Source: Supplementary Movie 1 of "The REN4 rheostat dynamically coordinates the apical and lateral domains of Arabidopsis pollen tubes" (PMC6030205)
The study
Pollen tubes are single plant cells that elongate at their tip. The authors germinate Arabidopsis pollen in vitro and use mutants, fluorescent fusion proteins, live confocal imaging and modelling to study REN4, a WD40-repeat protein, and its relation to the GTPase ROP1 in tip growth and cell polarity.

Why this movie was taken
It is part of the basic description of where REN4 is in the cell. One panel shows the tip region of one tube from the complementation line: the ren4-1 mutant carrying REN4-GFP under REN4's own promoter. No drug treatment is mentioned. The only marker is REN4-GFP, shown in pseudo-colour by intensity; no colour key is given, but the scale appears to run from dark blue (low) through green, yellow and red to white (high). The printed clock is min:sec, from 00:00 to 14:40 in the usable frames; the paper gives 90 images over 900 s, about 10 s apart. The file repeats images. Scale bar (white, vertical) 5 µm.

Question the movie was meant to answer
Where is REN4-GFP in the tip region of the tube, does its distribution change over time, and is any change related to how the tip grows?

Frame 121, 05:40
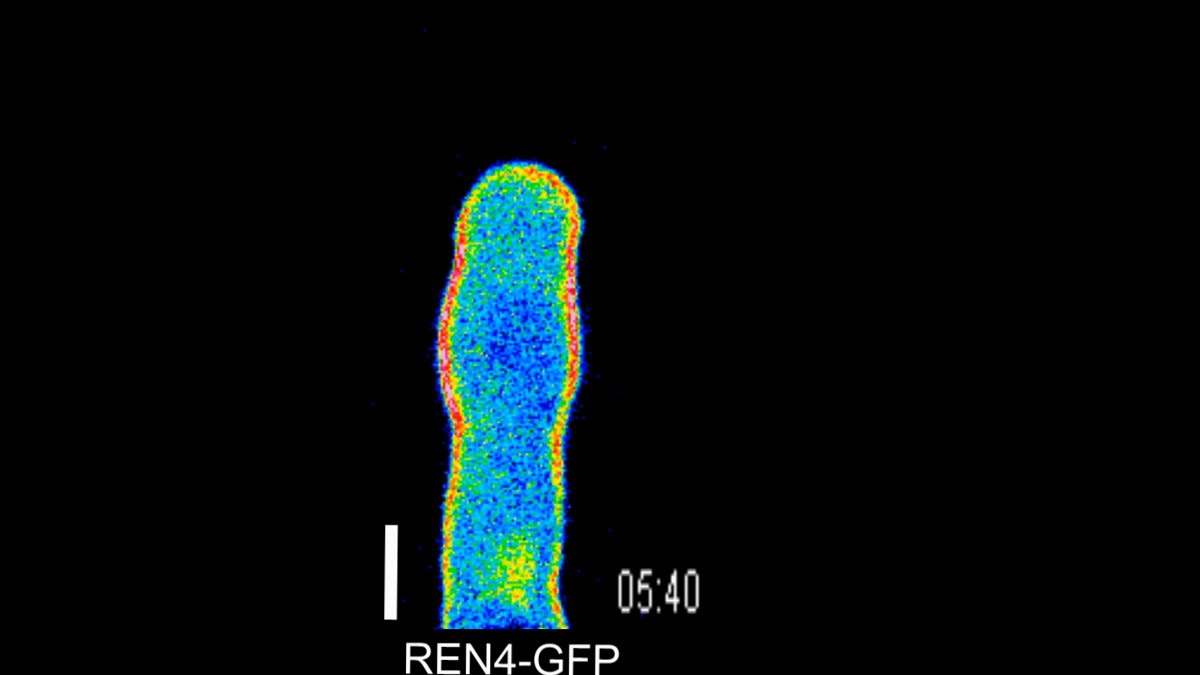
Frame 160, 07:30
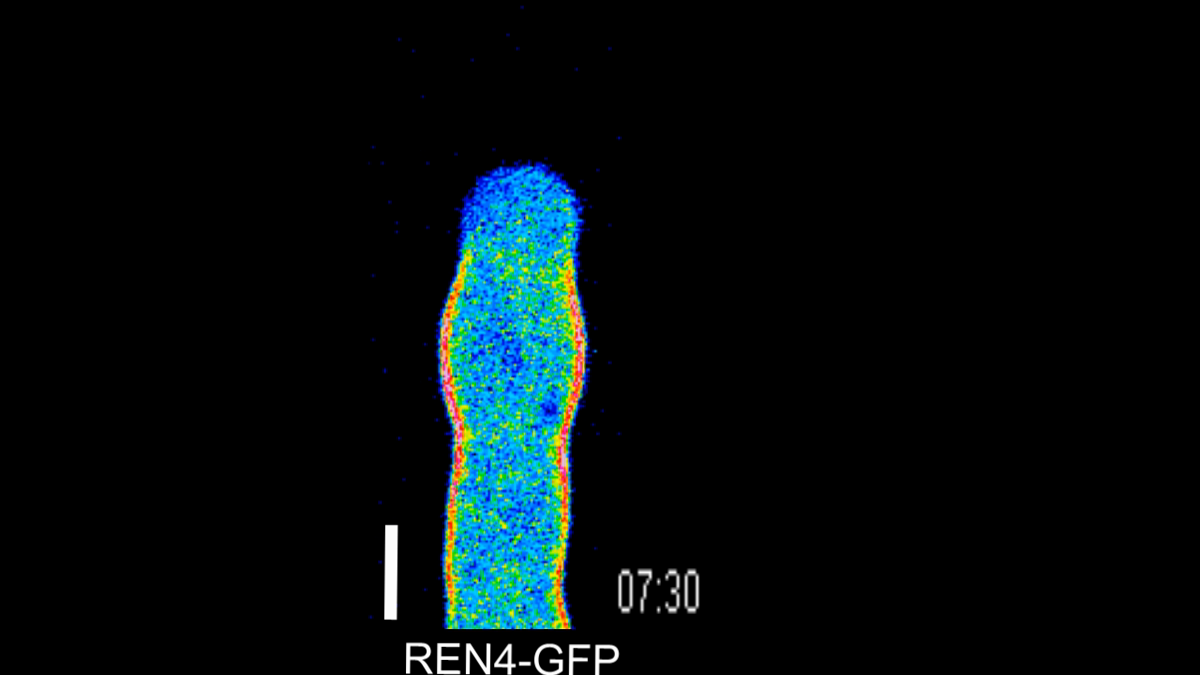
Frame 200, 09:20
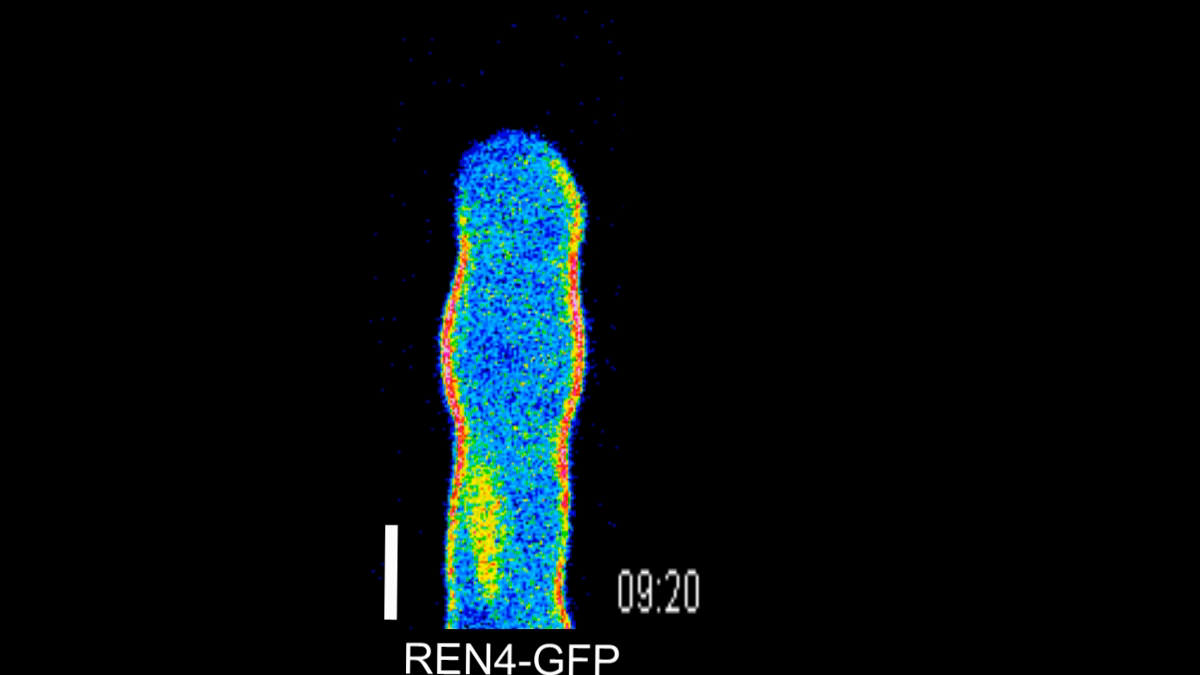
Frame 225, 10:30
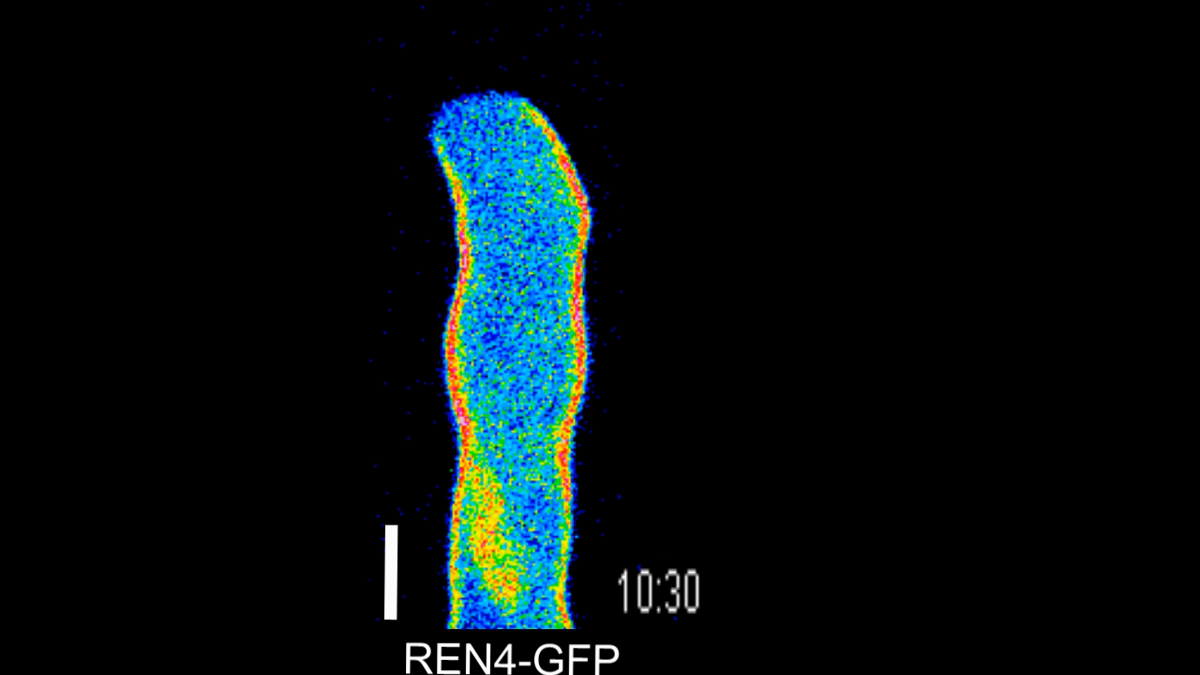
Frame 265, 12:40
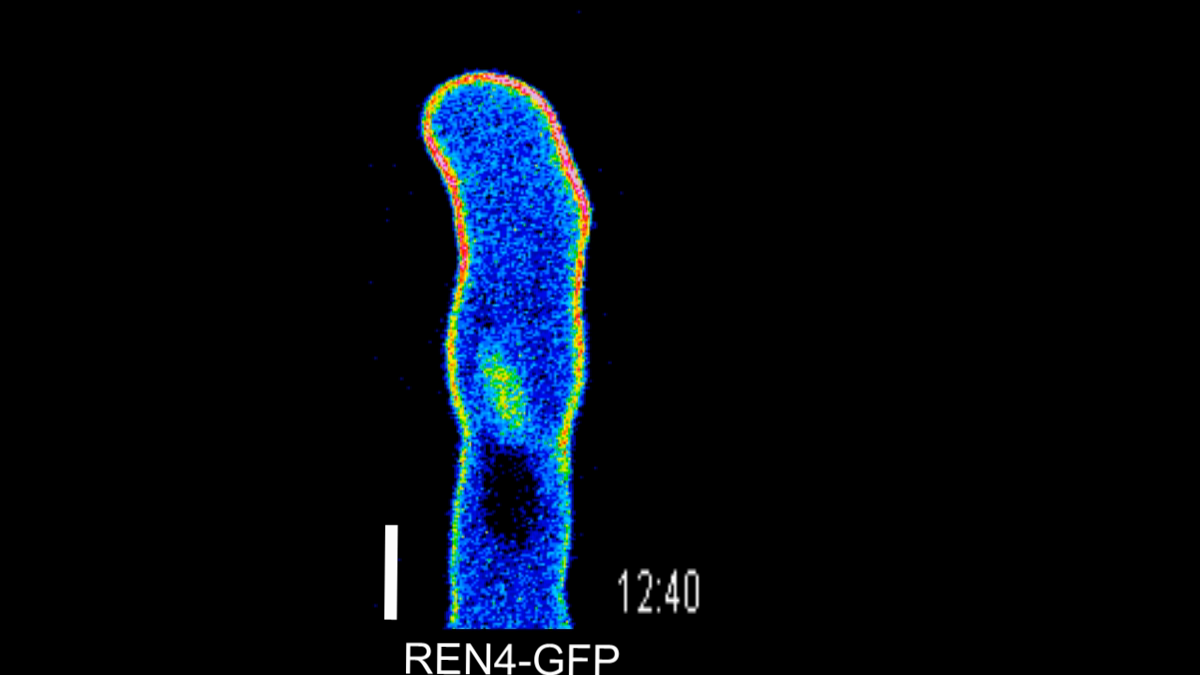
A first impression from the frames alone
One-sided return of REN4 precedes a turn away from that side. Seen: REN4 reappears on one shoulder from about 08:10 and strengthens by 09:20, while the other rim still begins well behind the tip. By 09:50 to 10:10 the REN4-poor side bulges outward and the tube bends toward it. Inference: local REN4 could restrict the ROP1 domain on one side and so steer growth. Tip steering by ROP is established, but a role for REN4 asymmetry in direction is not given in the background. An unseen earlier shift of ROP1 or secretion could equally set both patterns.

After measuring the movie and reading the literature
Pollen tube turns away from protein-rich side
In one growing pollen tube, the growth-restraining protein REN4 comes back on one flank and the tip later swings strongly to the other side, as the paper itself reports, but whether REN4 or a first weak sideways growth came first cannot be told.

Tests that could not be run come first. Movie 1 has no active-ROP1 marker, no perturbation, and one turn in one tube. Cause is therefore untested, and the order of first onset is not resolved.

What is seen (1 of 1 turn). REN4 covers the dome in a pause, leaves it at about 06:00-06:20, and returns on the right shoulder only. The right shoulder rises from an index of about 95 to 131 at 08:20 and 139 at 09:30; the left stays near 80. The tip then swings 24-33 degrees left at 09:30-10:10, the left shoulder advancing 2.5 µm/min against 0.7. Images in the window are distinct and regular, and the asymmetry shows in the raw crops.

Timing. A lasting REN4 asymmetry, from 490-500 s, leads the large turn by 60-70 s. A weak left bias of growth already exists at 440-470 s, but a brief right excess of REN4 appears at 450-460 s, only 2.0-2.5 SD above its baseline. I cannot say which came first, and withdraw my earlier claim that growth did. The lag peak, REN4 leading by 20 s, is broad and from one event.

Other movies. In Movie 2 the REN4-rich flank is mostly the slower one, but from the start, so it supports the side relation and not the order. A ren4-1 tube (1 of 1) turns sharply, so REN4 is not necessary for turning; its CRIB4 was higher on the future growth side for about 100 s beforehand. Against a simple ROP1-leads account, CRIB4 is low on the fast side during growth in both Movies 4 and 5, and in Movie 2 it is higher on the slow side at 180-220 s. A rim poor in marker on the growing side is therefore not special to REN4.

I lean towards an off-centre growth domain that sets both patterns (50%), with REN4 reinforcement close behind (35%). Both are inference.

Source. The paper already says that the REN4-excluded region predicts the new direction, citing this movie at 490-630 s, and Fig. 1d marks the uneven zone with arrows. The role in stabilising direction is modelled in Fig. 6 and argued in the Discussion. The nearest other paper opened, PMC5698331, shows active ROP1 shifting before guided turns. Figs 4 and 5 and Supplementary Figs 3 and 4 add no turning measurement. What is left is a one-tube timing note, so the finding is ordinary and already reported.

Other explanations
1. REN4 on the right shoulder restricts the growth domain and helps steer or reinforce the turn: about 35%. For: leads the large turn by 60-70 s; lag peak +20 s; binds active ROP1; the authors' model. Against: ren4-1 turns (1 of 1 tube), ren4-1 tubes are wavier, which fits stabilising rather than choosing direction; Movie 2 cannot test lead. Missing test: one-sided REN4 recruitment, and many turns with lags; cannot be run here.
2. Passive: membrane added by growth dilutes REN4 and it diffuses back where growth stops: about 12%. For: CRIB4 is also low on the fast side, so the pattern is not special to REN4 (though cytosol near the rim contributes); FRAP recovery, but similar in top, middle and bottom zones over 75 s. Against: at 360-380 s REN4 left the whole dome with no advance.
3. Artefact for the asymmetry: about 3%. Regular clock, growth side agrees at three thresholds, raw crops.

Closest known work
PMC6030205 (source; passages and figures opened): same observation, same movie, same directional claim. What is left: side-by-side timing in one tube. PMC5698331 (opened at search words): active ROP1 shifts toward AtLURE1 before turning ('representative of ten samples'), wall deposition uneven before turning; differs in marker (CRIB4) and in being guided.

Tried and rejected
Growth-first order: rejected as unproven after testing REN4 against its 390-430 s baseline. Legend's 420 s onset: not seen in my index. First contour run cut off the left of the bent tip; redone. Vertical registration dropped as unreliable. Repeated or blended images near 02:10-02:40, 03:40, 11:20 lie outside the window. Earlier episode at 150-170 s: REN4 higher on the right as growth stopped, direction +1 to -10 degrees; too brief to count. 'CRIB4 marks the growing side': fails during growth in Movies 4 and 5 and in Movie 2 at 180-220 s.

